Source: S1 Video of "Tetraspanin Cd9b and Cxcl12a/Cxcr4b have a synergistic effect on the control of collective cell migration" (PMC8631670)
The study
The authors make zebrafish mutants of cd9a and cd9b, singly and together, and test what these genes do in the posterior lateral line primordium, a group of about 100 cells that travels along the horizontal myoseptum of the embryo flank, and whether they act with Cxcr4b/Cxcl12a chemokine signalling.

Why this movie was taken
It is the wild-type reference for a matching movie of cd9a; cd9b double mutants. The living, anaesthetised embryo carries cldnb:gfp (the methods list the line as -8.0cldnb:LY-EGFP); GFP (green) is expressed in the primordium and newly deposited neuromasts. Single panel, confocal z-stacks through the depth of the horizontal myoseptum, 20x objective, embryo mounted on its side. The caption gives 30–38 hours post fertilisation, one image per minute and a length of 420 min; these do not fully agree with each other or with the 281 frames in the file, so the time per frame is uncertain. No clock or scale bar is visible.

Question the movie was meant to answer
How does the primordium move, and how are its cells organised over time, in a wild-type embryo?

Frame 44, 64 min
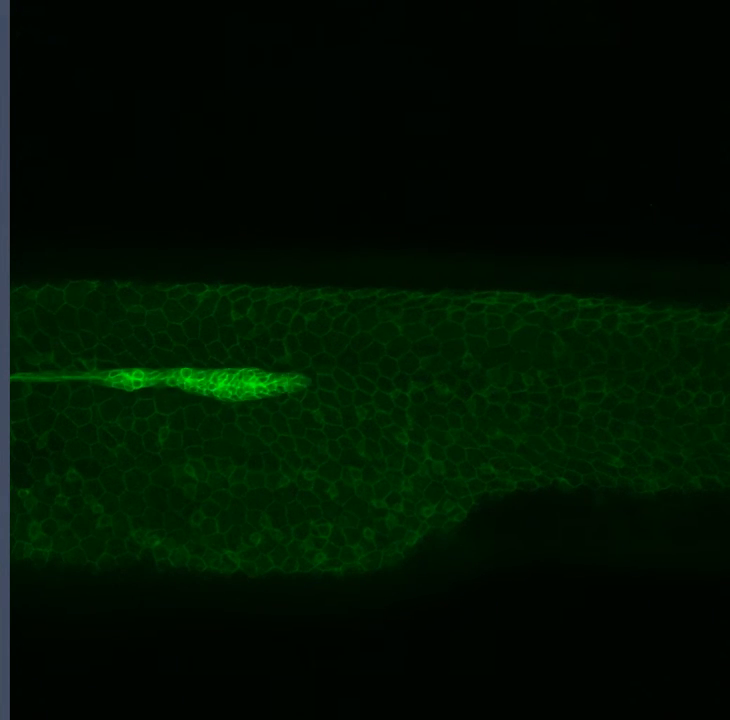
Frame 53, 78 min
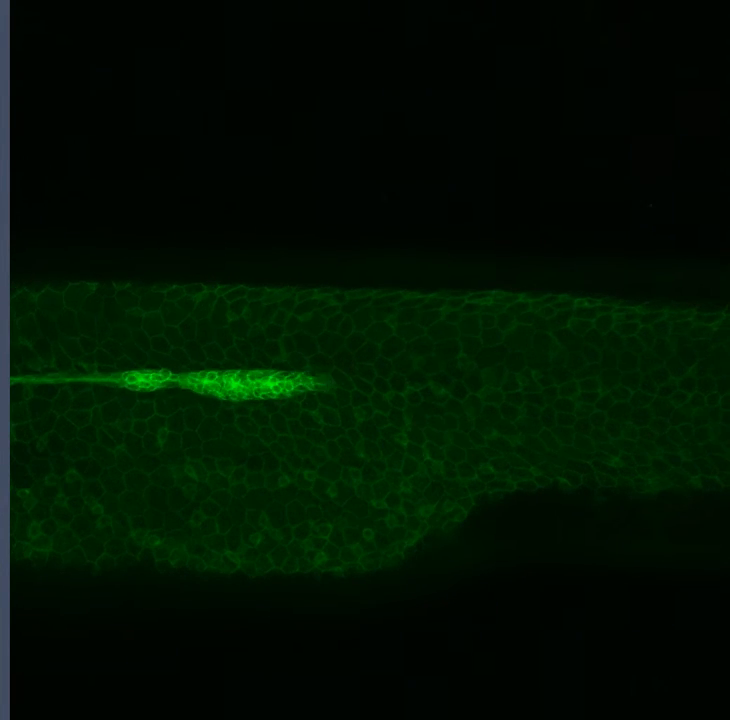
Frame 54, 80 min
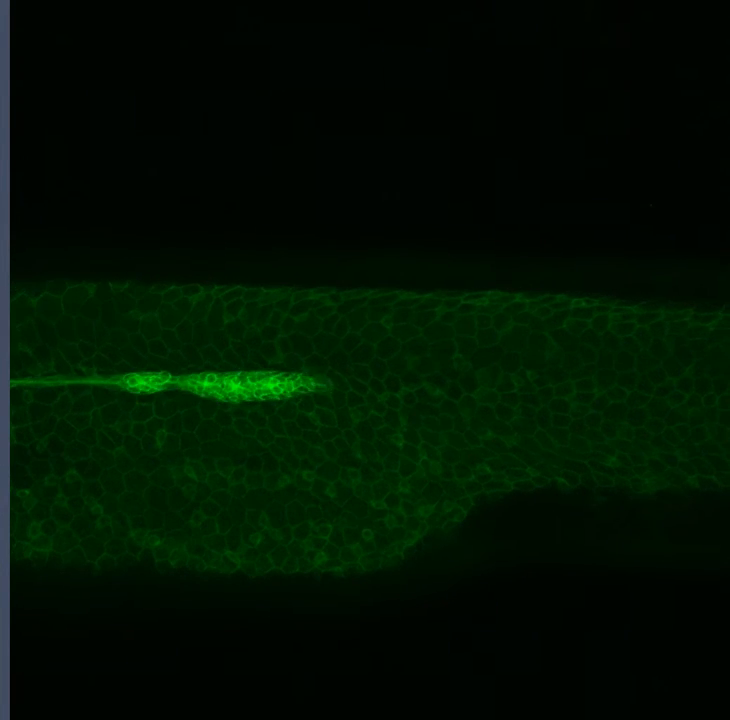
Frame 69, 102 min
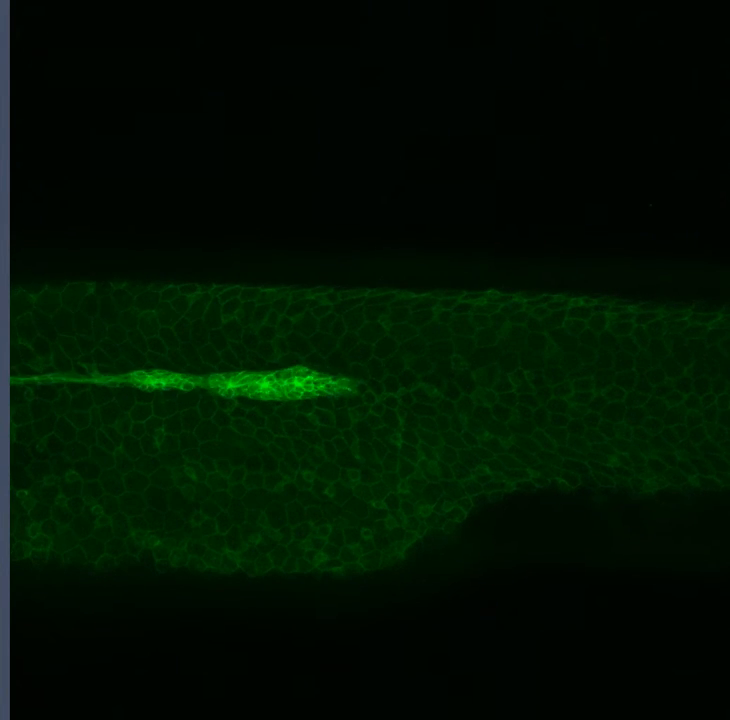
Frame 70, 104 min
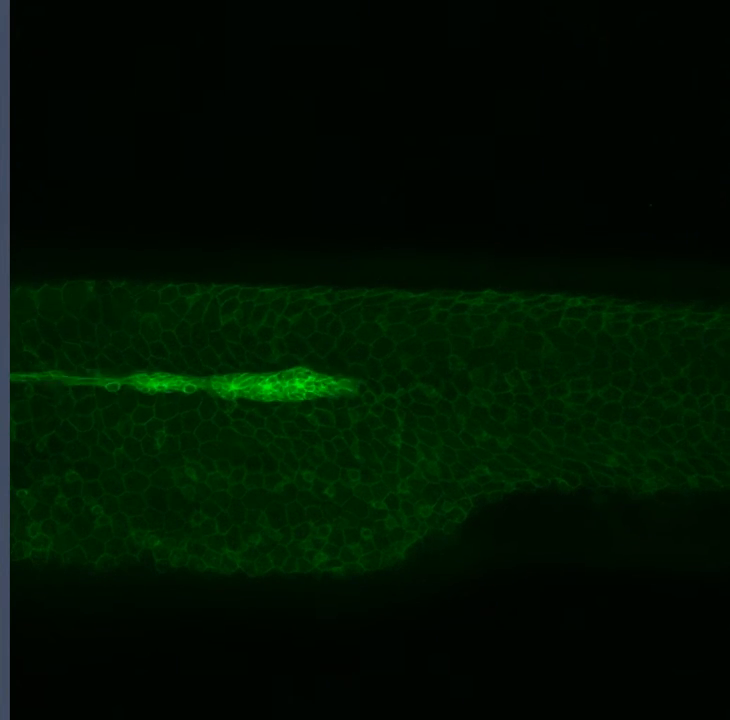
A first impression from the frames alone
The two rosettes lose speed in different ways. Seen: the first cluster falls to about two-fifths of front speed within roughly 40 min of its neck becoming distinct, then creeps for more than two and a half hours. The second holds about three- to four-fifths of the speed of the group ahead for about 90 min after its neck appears, then halts within about half an hour. From the contact sheets, the two travel roughly similar distances after their necks appear, each somewhat less than or about half of the visible group's initial length. Inference: release speed may depend on how stiff or wide the bridge is (it thins early for the first, stays several cells wide for the second), while the total distance may be more constrained. One pair of events cannot establish this.

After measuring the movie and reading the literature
Sense-organ clusters brake at different rates
In one normal fish embryo, the first cell cluster left behind by the moving lateral line group slowed early and crept for over three hours, while the second kept most of its speed and then stopped within about an hour; the one mutant embryo available does not show the same first-versus-second order.

Cause cannot be tested here: nothing was cut, no force was measured, and there is only one wild-type movie.

The lateral line primordium migrates steadily and leaves clusters that become sense organs. The reader noted that the two clusters released in this wild-type embryo lose speed differently. Both tracks confirm it (2 of 2 deposits, 1 embryo). The first falls from 0.85 to 0.39 of front speed by frame 64 and creeps until about frame 182. The second still runs at about 0.7 at frames 152-192 and stops near frame 245. Falling from half to one-tenth of front speed takes about 204 and 45 min, if frames are 1.5 min apart. Image correlation agrees. Ventral tissue hardly moves and dorsal skin slides the other way, so drift is excluded. The bridge description also holds: the first neck narrows to 12 px by frame 40, while the second is 13 px wide at frame 216. Similar travel does not hold firmly: 103 and 81 px, or 97 and 47 px, depending on the neck definition.

Is this a first-versus-second rule? In the only other movie, a cd9 double mutant, the first cluster takes 64 frames for the same fall and the second is still creeping at the end. Genotype and possibly neuromast identity differ, so this only weakens the rule.

Does bridge width set speed? Across four deposits, mean speeds at matched relative neck depth agree within 0.15 of front speed. But plain separation predicts speed nearly as well, absolute neck intensity does worse, and neck thinning does not consistently precede slowing. The first wild-type cluster also crept on a fainter thread than the one at which the second had stopped. A neck must thin when its rear end lags, so the association alone says little about pulling. In three halted clusters distance varies less than time, but this depends on a movable criterion.

The source paper says only that trailing cells decelerate. Its stills, shape graphs and position counts give no speeds, and a reviewer remarked that speed was never reported. Progressive slowing of about 20 trailing cells is known (PMC1847803), and coupling has been modelled as a control of deposition (PMC13405218). What is left as new is the measured difference in braking time. I found no such comparison, but much of this literature lies outside the searchable set.

Conclusion: a real difference within a known process, best read as ordinary variation; its mechanical reading is untested.

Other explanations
1. Bridge width or stiffness sets release speed (the reader's idea), ~15% as main cause. For: relative neck depth and speed match across 3-4 clusters within 0.15. Against: separation does nearly as well; no lead of neck over speed; with absolute measures it breaks: at neck intensity 250-350 means are 0.38 (WT R1), 0.31 (WT R2), 0.03 (mutant R1), and at 500-750 they run from 0.31 to 0.59; WT R1 crept at ~0.27 at f152-160 with neck intensity 150-170, below the 183-199 at which WT R2 stopped. Brightness differs between embryos, which weakens cross-embryo absolute comparisons.
2. Intrinsic timing: trailing cells lose motility or gain anchorage at a maturation-dependent time and the neck follows, ~50% (a mechanism within the best explanation). For: deposition is linked to lower cxcr4b and slowing of trailing cells (PMC1847803); clusters halt at different gaps, WT R1 185-222 px, WT R2 100-105, mutant R1 120-127. Against: no marker here, so untested.
3. Fixed travel distance, variable time, ~12%. For: in 3 halted clusters distance (103, 81, 72 px, valley <0.6) varies less than time to 0.1 of front speed (152, 81, 88 frames). Against: n = 3; at <0.5 distance is 97, 47, 45 px; the fourth cluster is not halted.
4. Consistent first-versus-second difference, ~10%. Against: the mutant, 0 of 1; genotype and neuromast identity are confounded.
5. Specimen drift, <3%.

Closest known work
Nearest: PMC1847803 (opened), each deposition results from progressive slowing of ~20 trailing cells that then settle. Same: gradual slowing. Left as new: only the measured difference in braking time between successive clusters.
PMC13405218 (opened): spring-linked model in which 'Depositer' cells have weak links and break off; slowing of trailing cells stretches the primordium. Same: coupling governs release. Differs: no braking time per neuromast in the passages read.
PMC5393887 (opened): leaves deposition to later work; summarises Streichan et al. (not opened), where rear elements of an elastic array fall off below a gradient threshold.
PMC12190404 (opened): sox2/sox3 loss delays first-neuromast deposition; no braking curves in the passages read.
PMC6704158 (opened): control primordium 88 µm/h; no cluster braking in the passages read.
PMC7688310: seen in search only.

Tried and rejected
Drift as source of the creep. Peak-tracking artefact. Equal travel distance as a firm result. Fixed separation at halt (100-222 px). Absolute neck intensity as the common predictor (error 0.12-0.24). Threshold width in the mutant (misreads its thin bright neck); valley ratio and FWHM used instead. Neck thinning leading slowing (lag test; threshold order). First-versus-second as a rule (mutant). Corrected from my first version: mutant R2, which is off the curve for absolute neck intensity, is not off it for relative neck depth.

